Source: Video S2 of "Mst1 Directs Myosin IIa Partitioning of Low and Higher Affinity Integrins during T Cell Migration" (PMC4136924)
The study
The authors study mouse CD4 T cells, either wild type or carrying a mutation in the gene for the kinase Mst1. They ask what Mst1 does in cell shape, contraction, adhesion and migration when T cells respond to a chemokine.

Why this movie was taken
It is the second of two example movies of wild-type cells, made for comparison with movies of Mst1 mutant cells filmed in the same way. Purified wild-type CD4 T cells sit in a chamber slide coated with ICAM-1, the ligand of the integrin LFA-1, and are exposed to the chemokine CCL19. The image is live differential interference contrast (DIC), a single grey panel with no fluorescent marker; light and dark edges are optical relief, not a label. The file has 31 frames. The frame interval, total duration and scale are not given, and no clock or scale bar is printed. The paper does not identify individual objects in the field, which differ in size.

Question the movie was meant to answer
What shapes do wild-type CD4 T cells take, and how do they move, on ICAM-1 in the presence of CCL19?

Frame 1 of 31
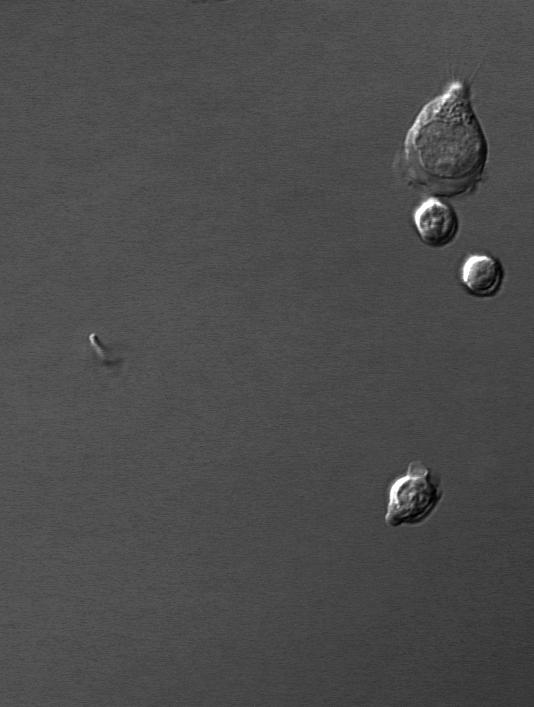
CD4 T cells meet two cues here: CCL19, which in other work signals through CCR7 and Gi, and ICAM-1 on the slide, which gives LFA-1 something to grip. Known outputs are Rac-driven actin assembly at a leading edge, Rap1-dependent activation of LFA-1, and myosin II contraction that squeezes the body and retracts the rear. Mst1 acts downstream of Rap1 through its partner RAPL (PMC7218056), so these wild-type cells set the baseline for how shape, contraction and adhesion are normally coordinated.

The cells start in different states. Two small cells, lymphocyte-like in size, are round with smooth outlines and no front or rear, so they are either not yet responding or only loosely attached. The lower cell has already broken symmetry: it pushes out a smooth, organelle-free lobe at one side and carries a small knob at the opposite end. The lobe could be an actin-filled pseudopod or a pressure-driven bleb, and one frame cannot say which end leads.

The much larger pear-shaped cell has a big nucleus, granular cytoplasm gathered toward its narrow end and fine fibres at that tip. T cells enlarge into blasts when activated (PMC10625614), and the study's other wild-type example of migrating CD4 T cells features a large crawler with a broad front and narrow tail, so this may be an activated T cell. A contaminating myeloid cell is not excluded. Whether any cell is migrating remains to be seen.

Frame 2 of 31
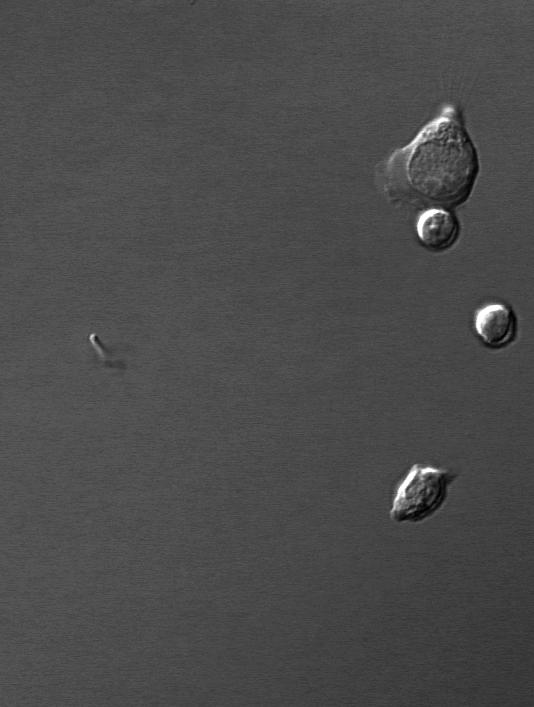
The large cell is crawling, and its front is the broad end. It spreads a thin, organelle-free lamella from one side of that end while the nucleus and narrow tip advance together, leaving fine fibres stretched behind the tip. Those fibres are therefore probably retraction fibres at a contracting, still-adherent rear. Actin assembly probably drives the lamella and myosin II the tail, though this cell's identity remains uncertain.

The polarised lower cell loses its rounded lobe and becomes an angular spindle with a small spike near the lobe's former side. Its body barely advances, so it is remodelling its cortex more than migrating. The lobe was short-lived, which fits a bleb or an unanchored pseudopod equally well.

One round cell shifts by about its own diameter without forming a front or tail, so it was probably carried or rolled while weakly attached. The other stays round and nearly in place as the large cell closes against it, giving no clear sign of chemokine-driven polarity.

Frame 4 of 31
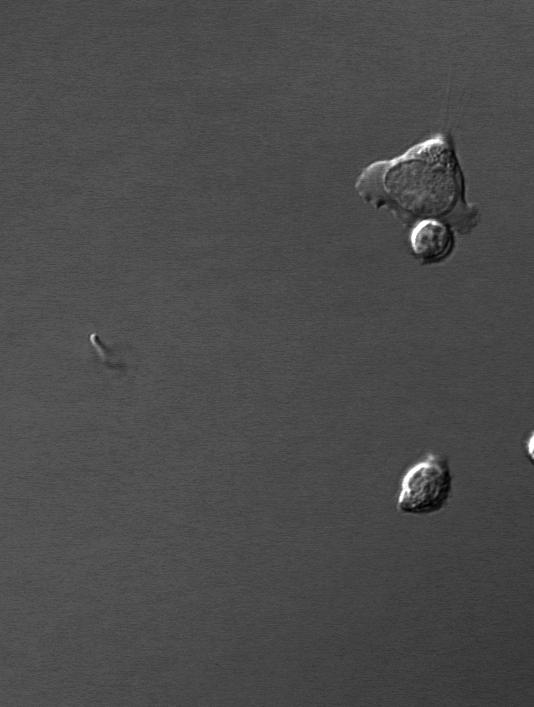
The large cell keeps crawling, but its front is now split around the small round cell in its path. The first lamella narrows to a thick-edged lobe, then broadens again with a scalloped margin, while a second thin lamella opens on the other side of the small cell. Competing sites of Rac-driven actin assembly could do this, with the obstacle perhaps keeping them apart. The nucleus and tip follow, and the fibres lengthen behind the tip, supporting retraction fibres at an adherent rear.

The small cell stays in contact and is displaced with the advance, so it is probably being pushed. A slight irregularity at its far edge could be its own protrusion or lamella beneath it.

The other round cell travels more than a diameter per frame, still unpolarised, and is leaving the field, which favours drift or rolling over crawling.

The lower cell shortens, draws in its spike and knob, and raises a small ruffle at its upper end. It shifts only slightly that way, so protrusion is not yet yielding much traction.

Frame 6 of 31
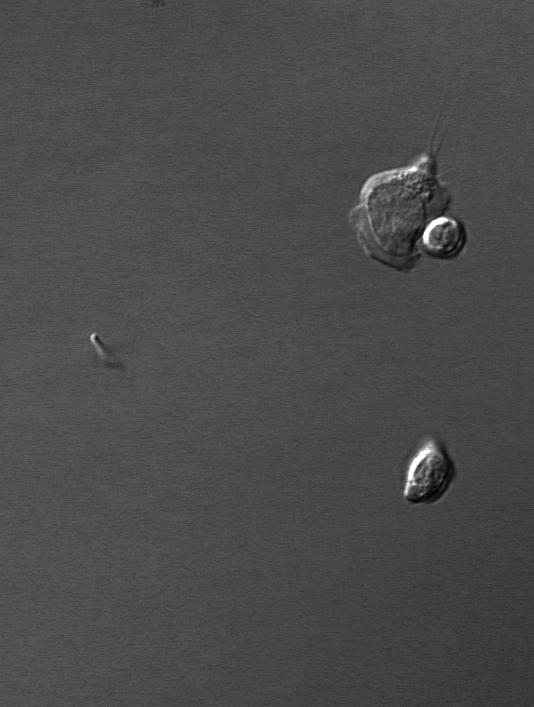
The large cell resolves its split front in favour of one side. The outer lobe shrinks to a ruffled edge and the lobe beyond the small cell rounds up and mostly withdraws, while a new lamella opens between the outer lobe and the small cell and becomes one broad leading sheet. Competition for actin regulators or membrane tension could produce such a winner. The nucleus changes from rounded to elongated as the body slides past the small cell, and the rear narrows to a neck on longer fibres, consistent with continued contraction against lingering adhesion.

The small cell stays round. It is first pushed a little further, to about half a diameter from where it began, then moves sideways and slightly back as the large cell comes alongside. It is therefore being bypassed, and either its own attachment or drag from the passing flank could draw it back. Its irregular far edge has gone, giving no support for a lasting protrusion of its own.

The lower cell now makes modest progress: its upper protrusion lengthens first, then body and rear follow by a fraction of a cell length. That order suggests a front is establishing, though the blurred tip may be lifted off the ICAM-1.

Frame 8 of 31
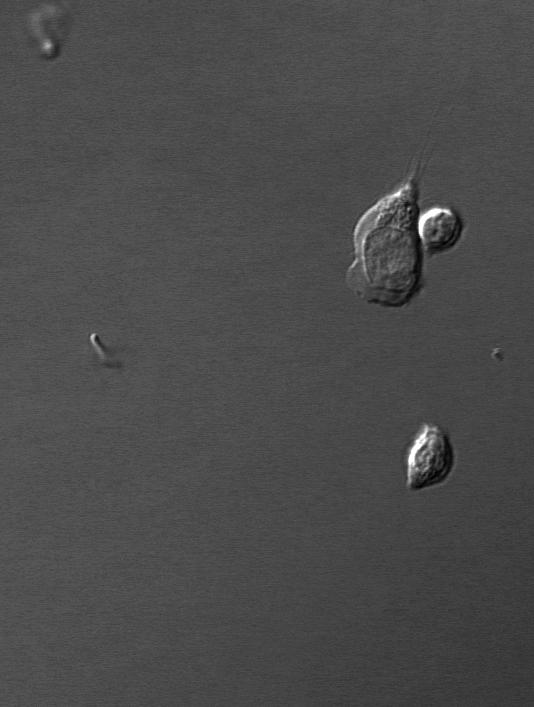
The large cell has passed the small one and now crawls as a teardrop with a single front. Its leading sheet first shows a scalloped margin along front and flank, then becomes a narrower frontal sheet with one smooth side lobe. The front advances farther than the tail, so the body lengthens and narrows, while the granular cytoplasm collects behind the nucleus. Lateral protrusion is probably being suppressed by cortical contraction. The tail's fibres tilt as their base moves away, fitting strands still anchored at their far ends.

The small cell stays round against the large cell's flank but slips back by about a quarter of its diameter, against the large cell's advance, to nearly where it stood in the first frame. A stretched attachment to ICAM-1 could have recoiled, or the passing flank could have carried it rearward. A tiny point at the contact in frame 7 is gone by frame 8, so the return needs no polarity.

The lower cell keeps heading toward the large one, about a fifth of its length in total. Its upper protrusion extends first, then the pointed rear catches up. This strengthens the case for crawling with some traction, although slow, and makes the opposite point the likely tail.

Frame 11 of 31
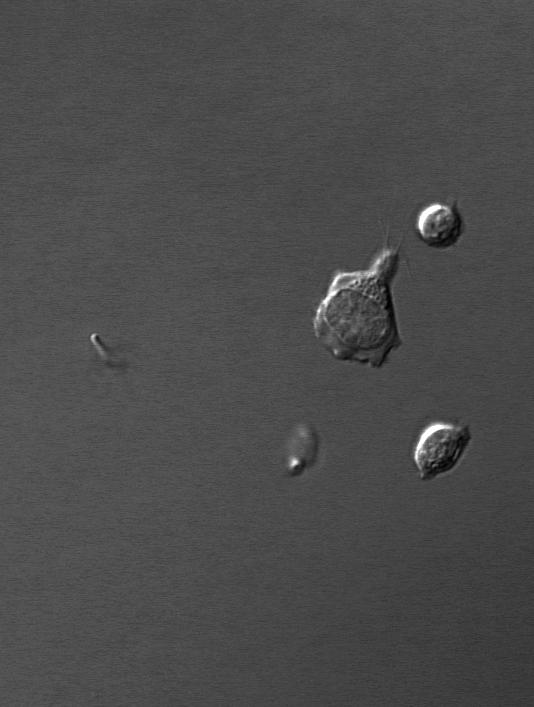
The large cell completes a crawling cycle in which protrusion leads and the tail then catches up. It pulls free of the small cell, briefly leaving a thin strand between them, while a new lamella fans from the flank away from that cell and turns its course. The rear first stretches into a long cone, then shortens to a blunt knob that advances farther than the front in the last step. The nucleus rounds again as the body shortens. Rear adhesions probably yielded to myosin II tension, though some fibres remain.

The small cell holds its place after release, so it probably has its own grip on ICAM-1. Brief spikes at its edge show cortical activity without polarity.

The lower cell swings its protrusion sideways, away from the large cell, and its body follows slightly. This revises its earlier heading toward that cell: its front is still steerable.

An out-of-focus body tumbles past at a steady, much faster pace, probably carried by fluid. Both crawlers take different directions, so flow alone does not explain their movement.

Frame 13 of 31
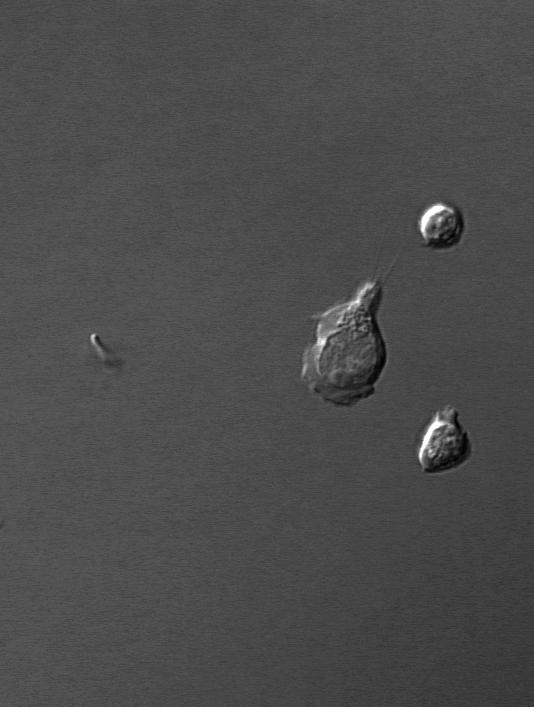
The large cell now crawls smoothly, with front and tail advancing by similar amounts in each step instead of stretching and then snapping forward. It keeps its course by replacing protrusions. The flank lamella at first bulges behind a notch, separate from the scalloped front; it then falls back beside the granular cytoplasm with a small trailing spike, while a new sheet fills the notch and joins a rounded front. Actin assembly is probably restarting ahead of lamellae whose adhesions stay put as the body passes. Fewer fibres trail the tip, and the clearest lengthens while its far end stays near the same spot, supporting a retraction fibre still anchored to ICAM-1.

The lower cell blunts its sideways protrusion, then extends a necked, ruffled one from its top. The body barely moves, so the sideways turn noted earlier was temporary: its front is unstable and gains little traction.

The small cell loses its spike and stays round in place.

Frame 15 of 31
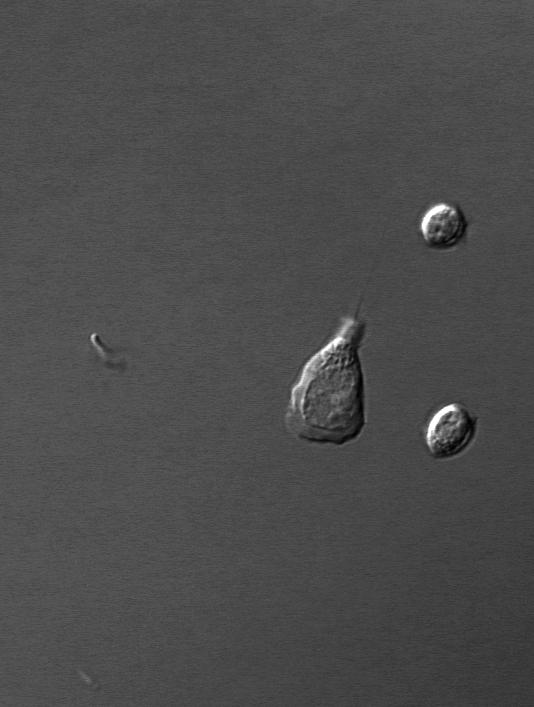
The large cell consolidates into one broad front. The flank lamella first shrinks to a spiky notch as the body passes, then a smoother sheet spans the front and adjoining flank while the opposite side straightens. Front and tail advance almost equally in both steps, and the nucleus lengthens along the direction of travel. Protrusion and contraction therefore remain coupled, probably by sustained Rac-driven actin assembly ahead and myosin II tension behind. The tail becomes a blurred stub, perhaps lifted off ICAM-1. The fibre that was clearest before is lost, while another still points back to nearly the same distant spot, so rear attachments appear to release one by one.

The lower cell's necked protrusion broadens as the body fills it; the pointed rear then retracts and the cell becomes a smooth oval with a small side spike. Its centre moves a fraction of a length, so this protrusion yielded more displacement than I suggested, although polarity then faded; simple recoil is also possible.

The small cell stays round and in place.

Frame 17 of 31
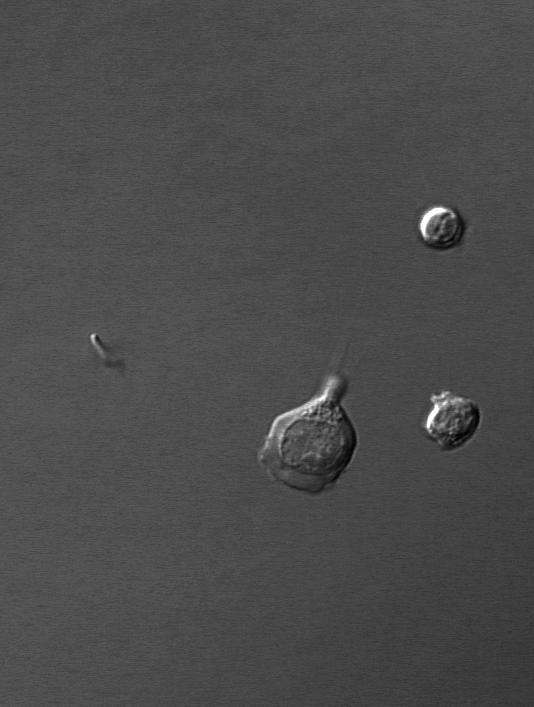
The large cell spreads its front while keeping up its pace, so it becomes broader and slightly shorter. Its lamella extends around the flank away from the neighbouring cells, first as a smooth sheet and then with a lobed, scalloped edge. The nucleus rounds as the body widens, as it did when the body shortened earlier. The tail advances at least as far as the front in both steps and narrows to a sharper neck behind the gathered granules. Myosin II contraction at the rear probably keeps up with Rac-driven actin assembly spread over a wider front. Two faint, shorter fibres now trail the tip, consistent with release or renewal of rear attachments.

The lower cell rounds up further, then raises a ragged ruffle at its top, near where earlier protrusions formed, with a slight point opposite. Its centre shifts only slightly that way. Protrusion therefore restarts after polarity faded, perhaps from a retained cortical bias, still with little traction.

The small cell stays round and essentially in place.

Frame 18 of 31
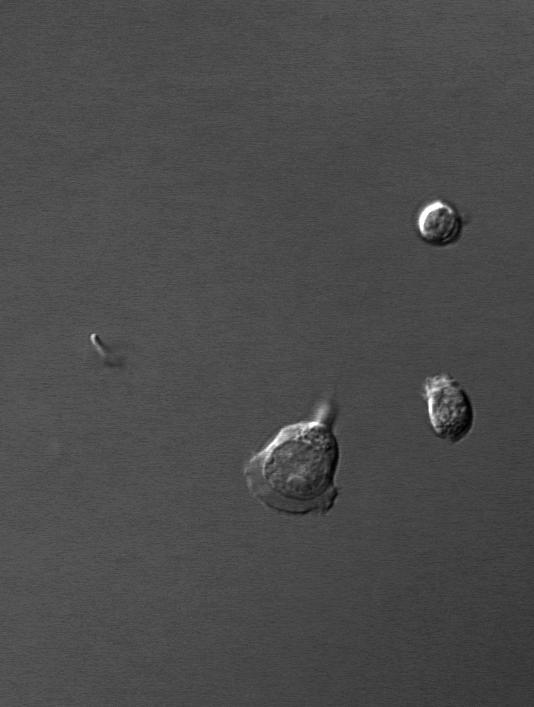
The lower cell repolarises, and protrusion now yields displacement. Its ragged ruffle widens into a cap across the upper end, the body narrows from round to oval, and the front advances more than the blunt rear, carrying the centre about a quarter of a cell length. Renewed ruffling at the site I guessed was cortically biased fits that idea. Rac-driven actin assembly probably widens the front while cortical myosin II squeezes the sides, with at least brief LFA-1 traction, though elongation accounts for part of the shift.

The large cell keeps its pace, with front and tail advancing about equally. Its lamella becomes a broad crescent around front and flank, ending in a small ruffle at the other corner. The body fills out behind the nucleus, leaving the tail as a blurred stub distinct from it and trailing one faint fibre. That strengthens the case for a rear mostly lifted off ICAM-1.

The small cell stays round, shifting slightly with a tiny spike at one side, still unpolarised.

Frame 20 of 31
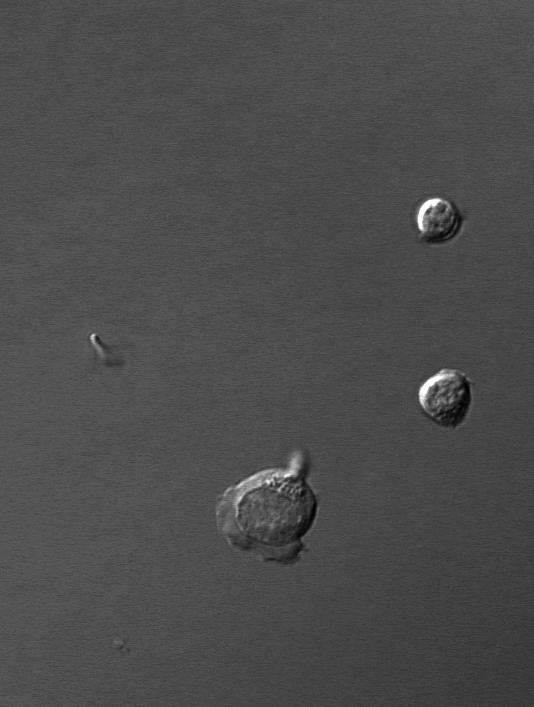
The lower cell completes a short protrusion-contraction cycle. Its ruffled cap collapses to a spike at one corner and then disappears, while the pointed rear moves up steadily and the front barely gives ground. The cell shortens from an oval to a nearly round body with a thin new cap toward the other corner. Because the rear caught up instead of the front recoiling, the earlier elongation became real displacement. Myosin II contraction probably pulled against a front briefly held by LFA-1, but the front is again unstable.

The large cell keeps its pace and course while its front reorganises. The smooth crescent narrows and folds at its leading edge, then reopens as a flank sheet and a ragged frontal lobe separated by a notch. Actin assembly is probably restarting at separate sites without interrupting rear retraction. The blurred tail follows at the same rate. Its last faint fibre is no longer visible, but strands this thin lie at the limit of the contrast, so remaining rear attachments are not excluded.

The small cell remains round, with only minor edge activity.

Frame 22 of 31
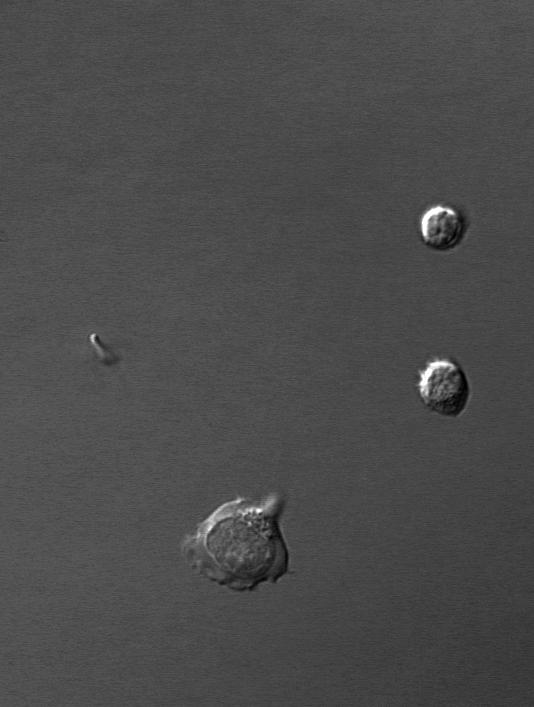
The large cell rejoins its divided front and keeps crawling on nearly the same course. New lamella fills the notch first, making one continuous sheet while the opposite flank pulls straight. That flank then bulges again with a thin margin and a small spike at its corner, as the leading edge turns scalloped and the first flank sheet becomes ragged. Actin assembly probably shifts around the front faster than the cell's heading changes. The blurred tail keeps pace and swings into line behind the direction of travel, as expected for a rear dragged by the body; how firmly it is anchored cannot be judged here.

The lower cell extends a knob at its top, then withdraws it and ruffles into short spikes along the upper side away from its pointed rear. The rear still advances steadily, so the cell gains about a fifth of its length despite an unstable front.

The small cell shifts a similar distance the opposite way while staying round and losing its edge spike. Such small displacements therefore do not require polarity, although shared drift cannot explain both.

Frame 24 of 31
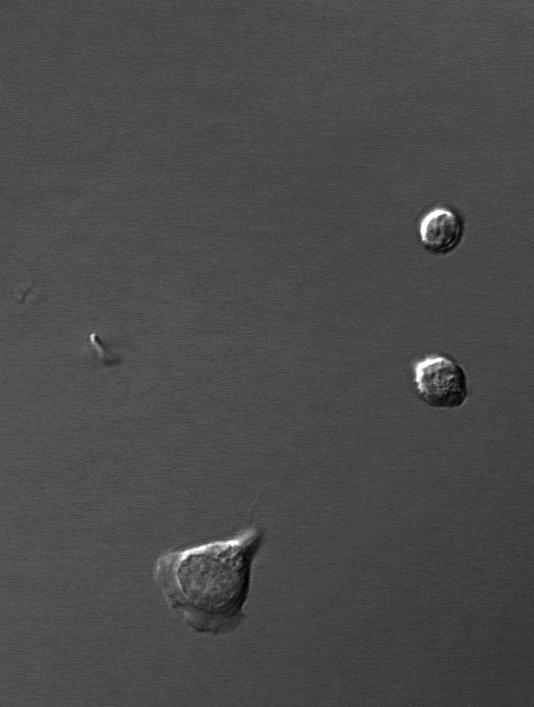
The large cell pulls its flanks in and crawls as a teardrop again, and its rear is still attached. The front advances first while the tail lags. The old flank lamella is left as a scalloped fold beside the granules, and the opposite flank turns angular. The tail then catches up, both flanks pull straight into a cone, and protrusion is confined to two thin sheets at the front. Cortical myosin II tension probably clears the sides while Rac-driven actin assembly persists ahead.

A thin fibre appears faintly and then clearly, running from the tail back to near where the tail recently stood. Some attachments to ICAM-1 therefore persist or are renewed, though the tail body may still be raised.

The lower cell gathers its short spikes into a ruffled cap, and its pointed rear blunts and moves up slightly more than the front. It gains only about a tenth of its length, so retraction continues with weak traction.

The small cell stays round and unpolarised.

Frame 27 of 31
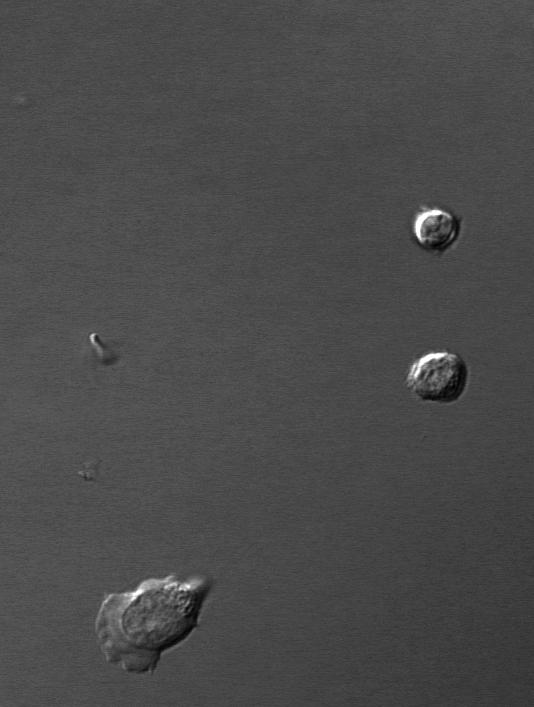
The large cell broadens, turns, then stretches again. Its front first spreads into a scalloped crescent while both flanks bulge, and the tail keeps pace or slightly outpaces it. The flank sheet then folds beside the granules. In the last step the front moves on while nucleus and tail slow, so the nucleus lengthens, the opposite flank straightens and the lamella divides into lobes. The course bends further away from the two smaller cells, toward the side where the crescent spread. Actin assembly biased to that side probably steers the turn, while rear retraction briefly lags. The tail fibre fades to the limit of visibility, which does not show whether it has released.

The lower cell loses its pointed rear and becomes a rough oval. A brief spike forms on one side and disappears, then a ruffled edge appears opposite. With almost no net displacement, polarity has faded again.

The small cell stays round and nearly in place but now shows short projections on opposite sides: cortical activity without a chosen front.

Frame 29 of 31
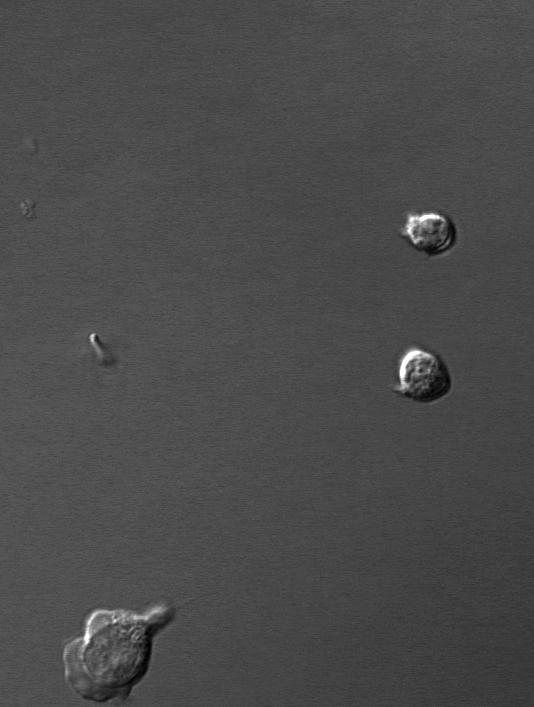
The small cell makes its first convincing attempt at polarity. Its scattered projections give way to one small point, which becomes a ragged ruffle on the side nearer the large cell's path, while the opposite edge stays smooth and the body becomes oval. Local Rac-driven actin assembly has probably won over competing sites, but the body shifts only slightly, so traction is unproven.

The lower cell extends a blunt knob on that same side, then withdraws it and forms a spike at the adjacent corner. Its far edge follows, moving the body about a quarter of its length, so contraction again outlasts an unstable front. A shared cue or coincidence could explain the matching direction.

The large cell advances evenly and continues its turn. Its flank smooths, then pushes out a round lobe separated by a notch from the front, while the tail narrows to a neck. A fibre is clear again behind it, so some rear attachment probably persists or has been renewed.

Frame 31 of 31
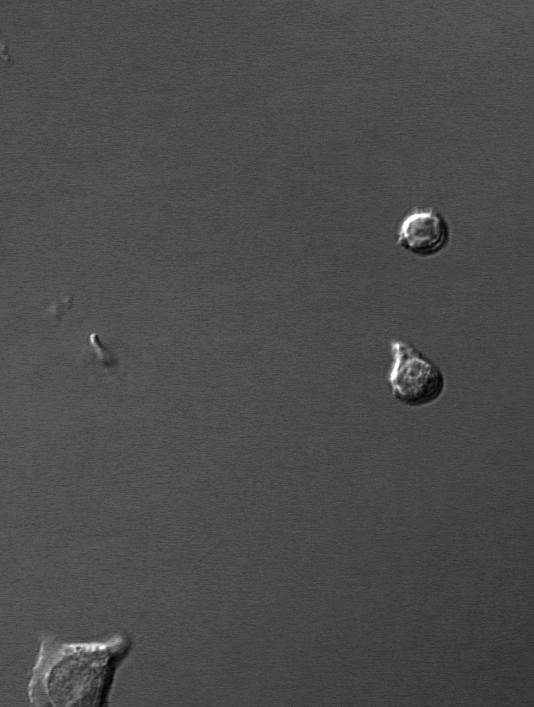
The lower cell breaks symmetry again, but with little displacement. Its corner spike gives way to a rough edge facing the large cell's path, then a cone-shaped, knobbed projection forms at the upper corner, near many earlier protrusions. That fits a lasting cortical bias. However, the body shifts only about a seventh of its length, partly away from the projection, so this could be an unanchored front or a rear-like projection.

The small cell does not sustain a single front. Its ruffle shrinks to a spike, new spikes form along the adjacent edge, and it rounds up. It still edges about an eighth of its diameter further toward the side of its earlier ruffle, so some weak traction may remain.

The large cell crawls out of view with nucleus and tail still advancing together. Its flank lobe flattens, then reopens as a thin angular sheet. Its tail fibre fades from view, which alone does not prove release.

Over the movie, the large cell migrates fastest and most persistently. The lower cell, despite its unstable front, has crawled about two of its own lengths, mostly along one direction, and only the small cell has stayed near its starting place.

